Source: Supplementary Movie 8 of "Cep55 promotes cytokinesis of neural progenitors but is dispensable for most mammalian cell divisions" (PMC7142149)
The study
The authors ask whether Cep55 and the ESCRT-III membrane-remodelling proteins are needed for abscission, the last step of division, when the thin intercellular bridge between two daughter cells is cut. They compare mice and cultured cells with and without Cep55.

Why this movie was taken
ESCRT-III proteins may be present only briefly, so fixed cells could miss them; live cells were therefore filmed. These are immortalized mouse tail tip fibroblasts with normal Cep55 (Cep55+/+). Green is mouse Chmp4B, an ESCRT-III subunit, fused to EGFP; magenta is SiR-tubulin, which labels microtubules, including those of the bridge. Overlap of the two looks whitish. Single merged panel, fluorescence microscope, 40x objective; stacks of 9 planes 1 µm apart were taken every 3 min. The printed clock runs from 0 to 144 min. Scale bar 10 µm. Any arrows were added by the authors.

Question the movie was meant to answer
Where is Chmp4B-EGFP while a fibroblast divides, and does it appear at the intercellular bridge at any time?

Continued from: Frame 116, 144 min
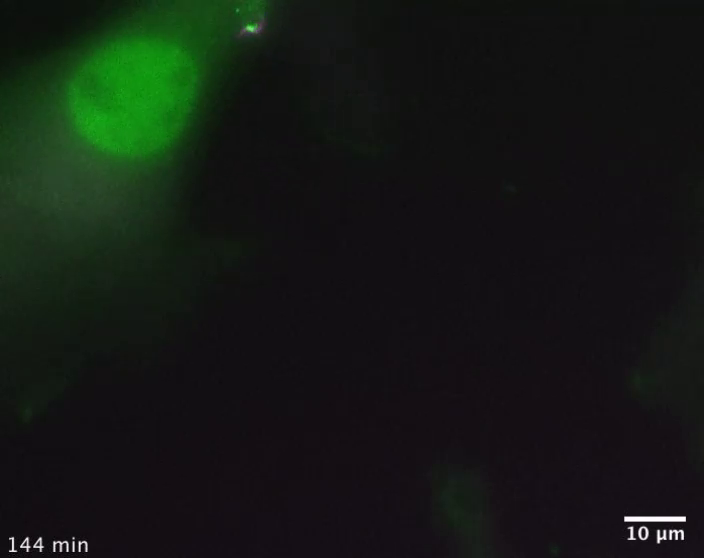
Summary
A dividing fibroblast pinches in two, keeps its daughters joined by a microtubule-packed bridge, then separates them by abscission. In other cells, ESCRT-III filaments constrict the bridge membrane beside the midbody.

This Cep55+/+ cell was rounded, with a compact spindle, at 0 min. It furrowed between 9 and 12 min, and SiR-tubulin condensed into a bridge core by 18 min. The daughters were hauled toward a neighbour, then respread from about 30 min. By 51 min the bridge was a straight rod about 5 µm long, probably under tension, while Chmp4B-EGFP remained diffuse.

Between 60 and 63 min the daughters recoiled and the rod went slack, suggesting abscission, rupture or a paying-out tether. A Chmp4B focus stood out on the remnant from 72 min, and the sister left view by 75 min. The focus dimmed at 108-117 min, then brightened to about twice its 120 min strength by 141 min and was still present at 144 min, flanked by tubulin. The remnant travelled with one daughter. The cut itself was not resolved.

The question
Chmp4B-EGFP is diffuse in the mitotic cell and in both daughters, then concentrates at the bridge remnant about an hour after furrowing. The movie answers the question partly. Late localisation to midbody-like tubulin is clear: the focus sits on the tubulin spot at 72 min, nearer one end of the rod at 84-102 min, and between tubulin arms from about 108 min. No focus is seen on the bridge at 51-60 min, although bright cytoplasm hides any earlier one and a brief focus could fall between frames. Recoil preceded the visible focus, and the authors' legend also places the focus after abscission, so recruitment before the cut, and any role in cutting, remain unproven here. Traction can break bridges without ESCRT recruitment in human fibroblasts replated after detachment (PMC5823655), which makes a mechanical cut plausible. Order may vary: the study's other Cep55+/+ movies show Chmp4B at the bridge before the cut, and its Cep55-/- cell separates with no evident focus. One Cep55+/+ cell cannot test Cep55 dependence.

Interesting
1. One daughter keeps the Chmp4B-positive remnant for over an hour (72-144 min). It could be a stable ESCRT-III polymer after a first cut, or machinery awaiting a second. In HeLa cells, Chmp4B exchanges quickly at midbodies but hardly at all in remnants after division (PMC10390626), yet here the focus brightened late. Persistence is well supported; its meaning is uncertain. A membrane marker with faster imaging would show whether a tether remains; photobleaching the focus would measure subunit turnover.

2. Chmp4B-EGFP appears enriched in the retained daughter's probable nucleus, with nucleolus-like gaps (102, 144 min). The same pattern appears in the study's other Chmp4B-EGFP movies, with and without Cep55. It could reflect nuclear Chmp4B, tag or overexpression effects, or cleaved EGFP. I am fairly confident of enrichment, although cell thickness also contributes. A DNA dye, endogenous tagging and a blot for free EGFP would test it.

3. The dividing pair was pulled about 20 µm along a strand toward a neighbour (15-18 min). A retained process may guide daughters during late cytokinesis. Movement is clear; the mechanism is a guess. Cutting the strand by laser and imaging actin and adhesions would test it.

